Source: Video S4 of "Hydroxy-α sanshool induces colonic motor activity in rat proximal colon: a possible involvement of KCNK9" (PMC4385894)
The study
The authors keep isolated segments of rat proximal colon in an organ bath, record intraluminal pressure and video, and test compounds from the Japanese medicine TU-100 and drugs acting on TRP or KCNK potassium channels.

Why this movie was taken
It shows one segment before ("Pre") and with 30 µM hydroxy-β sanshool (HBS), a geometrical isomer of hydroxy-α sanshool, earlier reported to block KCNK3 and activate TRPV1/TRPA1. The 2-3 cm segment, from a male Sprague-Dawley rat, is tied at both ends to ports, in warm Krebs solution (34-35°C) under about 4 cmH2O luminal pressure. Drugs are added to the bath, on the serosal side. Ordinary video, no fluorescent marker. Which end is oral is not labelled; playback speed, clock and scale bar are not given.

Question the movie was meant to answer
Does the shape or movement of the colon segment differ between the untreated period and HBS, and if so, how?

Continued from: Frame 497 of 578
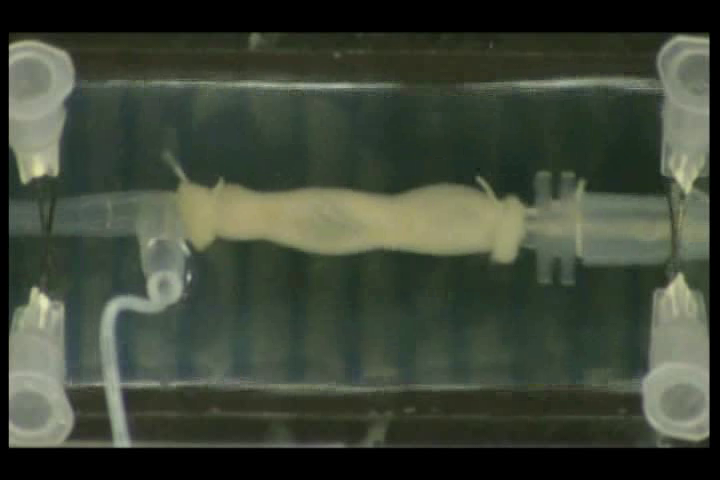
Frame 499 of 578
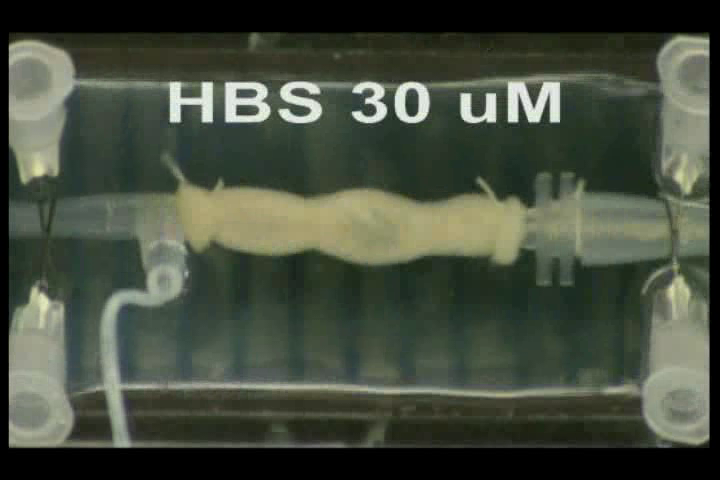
The colon is now labelled as exposed to 30 µM HBS, and it still carries partial circular contractions around a relaxed, fluid-filled bulge. The shape changes abruptly as the label appears, and the bath surface changes with it, so the recording is almost certainly cut here. This is a new state after an unknown delay, not a sudden movement.

In this state the muscle near the port is relaxed and its compartment filled. A waist about two-thirds as wide as the bulge separates it from this see-through bulge at mid-segment, whose own muscle is probably slack. The far half, formerly a wide chamber, is now drawn in to a similar width. Both narrowings are milder than the rings of the untreated waves, and the bulge is about as wide as the fullest untreated chambers.

HBS could have depolarised far-half muscle or its neurons, but the untreated wave moving on from the port could also produce this arrangement. No closure or general narrowing is visible, and the wall holds nearly still after the cut. Only the coming sequence of contractions can show whether HBS changes their strength, spread or rate.

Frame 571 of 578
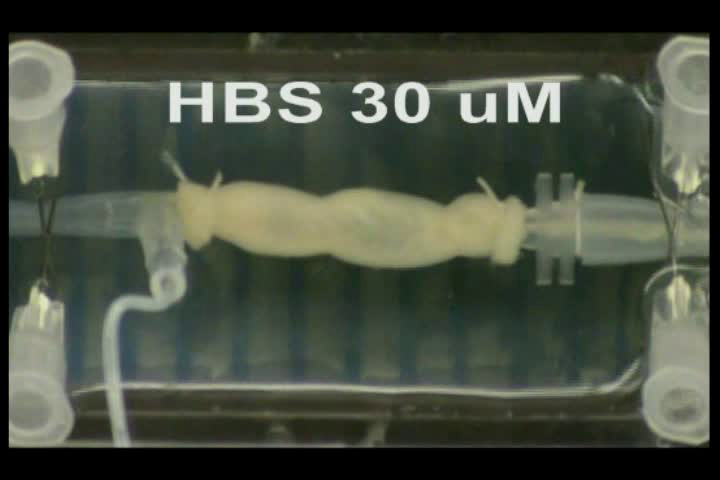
With HBS in the bath, the colon keeps contracting phasically at two sites on either side of its bulge, but shallowly. At first both constrictions creep away from the port by about 6-7% of the segment's length, at roughly the pace of the slower untreated rings, and then loosen: the waist opens from about two-thirds to three-quarters of the bulge's width, and the far contraction releases beside the bulge into a short notch with a small rounded compartment beyond. The bulge lengthens toward the far tie and narrows slightly. Then muscle just behind the waist tightens again, followed by the notch, and the bulge swells to its widest, as expected if fluid is held between them. By the end both are loosening once more, and the new waist has drifted a few percent onward.

Release behind and re-excitation in the wake resemble untreated behaviour, so HBS has not stopped the motor rhythm. These constrictions never fall below about 65% of the bulge, however, whereas untreated rings narrowed to 50-60%, and the segment is fuller overall. HBS may be weakening the excitation that recruits circular muscle; bath-applied TRPA1 agonists do reduce motor complexes in mouse colon [PMC7267031]. Sustained depolarisation from KCNK3 block might instead have raised tone everywhere, but no general narrowing appears. Extra luminal filling or a quiet phase could look the same, so a drug effect is suggested, not shown.

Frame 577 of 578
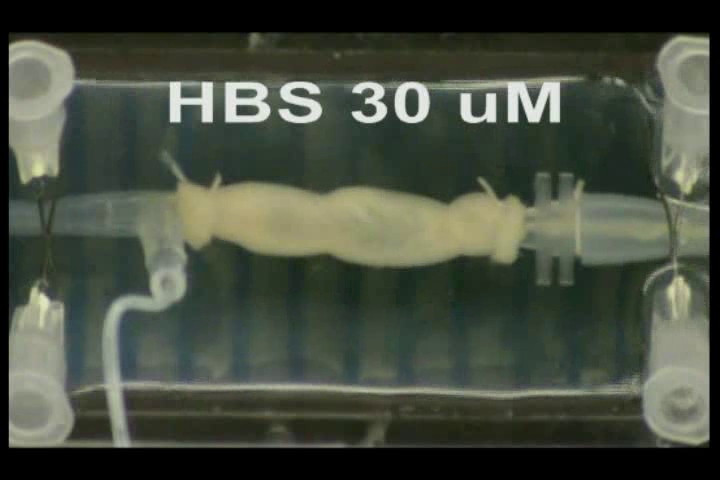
With HBS present, the colon changes little over these last few frames. Circular muscle keeps the shallow waist between the port compartment and the mid-segment bulge, and the short notch before the far tie, both in place and perhaps still loosening slightly. The bulge stays distended, with its see-through centre, so its muscle is still relaxed between two sites of modest force. The interval is too brief for this near-stillness to mean paralysis, since untreated rings also paused for longer.

Taken together, the movie shows untreated colon making rings that narrowed to about 50-60% of the neighbouring wall and travelled far along it, and HBS-labelled colon making shallower constrictions that tighten, creep and loosen around a fuller lumen. The HBS constrictions moved only short distances, but untreated rings could also creep or stall for as long, so depth and filling differ more clearly than movement. That fits weaker recruitment of circular muscle rather than a general rise in tone, but the site, whether nerve, pacemaker cell or muscle, and the channel, whether KCNK3, TRPV1 or TRPA1, remain guesses. The pressure record, a longer HBS period and a vehicle control would be needed to rule out a quiet phase or extra filling.

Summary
The colon wall generates its own movements: circular muscle narrows the lumen, probably paced by interstitial cells and coordinated by stretch-sensitive myenteric neurons, while neighbouring muscle relaxes and fills. Times are frame numbers because playback speed is unknown.

Untreated, a mid-segment waist formed, spreading toward the side-arm port as it gathered (1-73), then faded almost in place as muscle near the port contracted (73-145). A ring left the port region (145-195), slowed, and was followed by a second contraction that trapped a bulge (195-259). The first ring then relaxed while the second deepened and recruited the bulge's wall, leaving a long contracted zone (259-323). This became one narrow ring (339) that travelled on, slackened, and died before the far tie (395-481) while the port-side muscle contracted again. No constriction visibly closed the lumen.

A pipette crossed the bath (483-487) without immediate response. After an apparent cut, the HBS label appeared (by 499). Two shallow constrictions on either side of a distended bulge crept away from the port and loosened, then tightened and loosened again by 571, with little change to 577.

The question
Partly. The shape differs. Untreated rings narrowed to about 50-60% of the neighbouring wall; every untreated stretch as long as the HBS period reached 58% or less of the widest part at some moment. With HBS (499-577) neither constriction fell below about 65% of the bulge's width. The segment was also fuller, its mean width about a tenth above the untreated average and 5% above the fullest untreated stretch. Sustained general narrowing is not seen; a companion film of another segment shows that capsaicin, by contrast, was followed by a far half that stayed narrowed.

Movement differs less. The wall moved about as much with HBS as without, and its constrictions crept at the pace of the slower untreated rings. None travelled more than about 7% of the segment, whereas untreated rings crossed a quarter or more, but untreated constrictions also stalled for as long.

The HBS period is much shorter than the untreated one, the delay is unknown, and untreated filling was already varying. A drug effect on contraction depth is therefore suggested, not established.

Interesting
1. Contractions repeatedly began beside the side-arm port (73-145, 195-249, 417-481), and rings then moved away from it. Rings in another untreated segment of the study, on similar ports, did the same. Long contractions in whole rat colon start proximally and run anally [PMC3618275], so the port end may be oral, or the tie may irritate the wall. I am confident of the recurrence, not the cause. Reversing the segment between ports, with diameter mapping, would separate tissue polarity from the mounting.

2. With HBS, the two constrictions tightened and loosened twice, nearly together, while the bulge between them swelled as they tightened (499-571). A shared pacemaker or reflex drive could couple them, or the swelling could simply be trapped fluid. I am fairly sure of the repeat, but two cycles do not establish a rhythm. A longer recording with pressure, before and after tetrodotoxin, would show whether HBS changes the rate and whether nerves are needed.

3. A distended bulge ahead of the second ring collapsed almost in place, forming one long contracted zone (289-323), from which the ring ran on quickly. Stretch may have triggered its muscle, or the ring's excitation may have spread through pacemaker coupling. The collapse is clear; the trigger is a guess. Local balloon distension with calcium imaging of muscle, interstitial cells and neurons, with and without hexamethonium or tetrodotoxin, could show which cells act first.

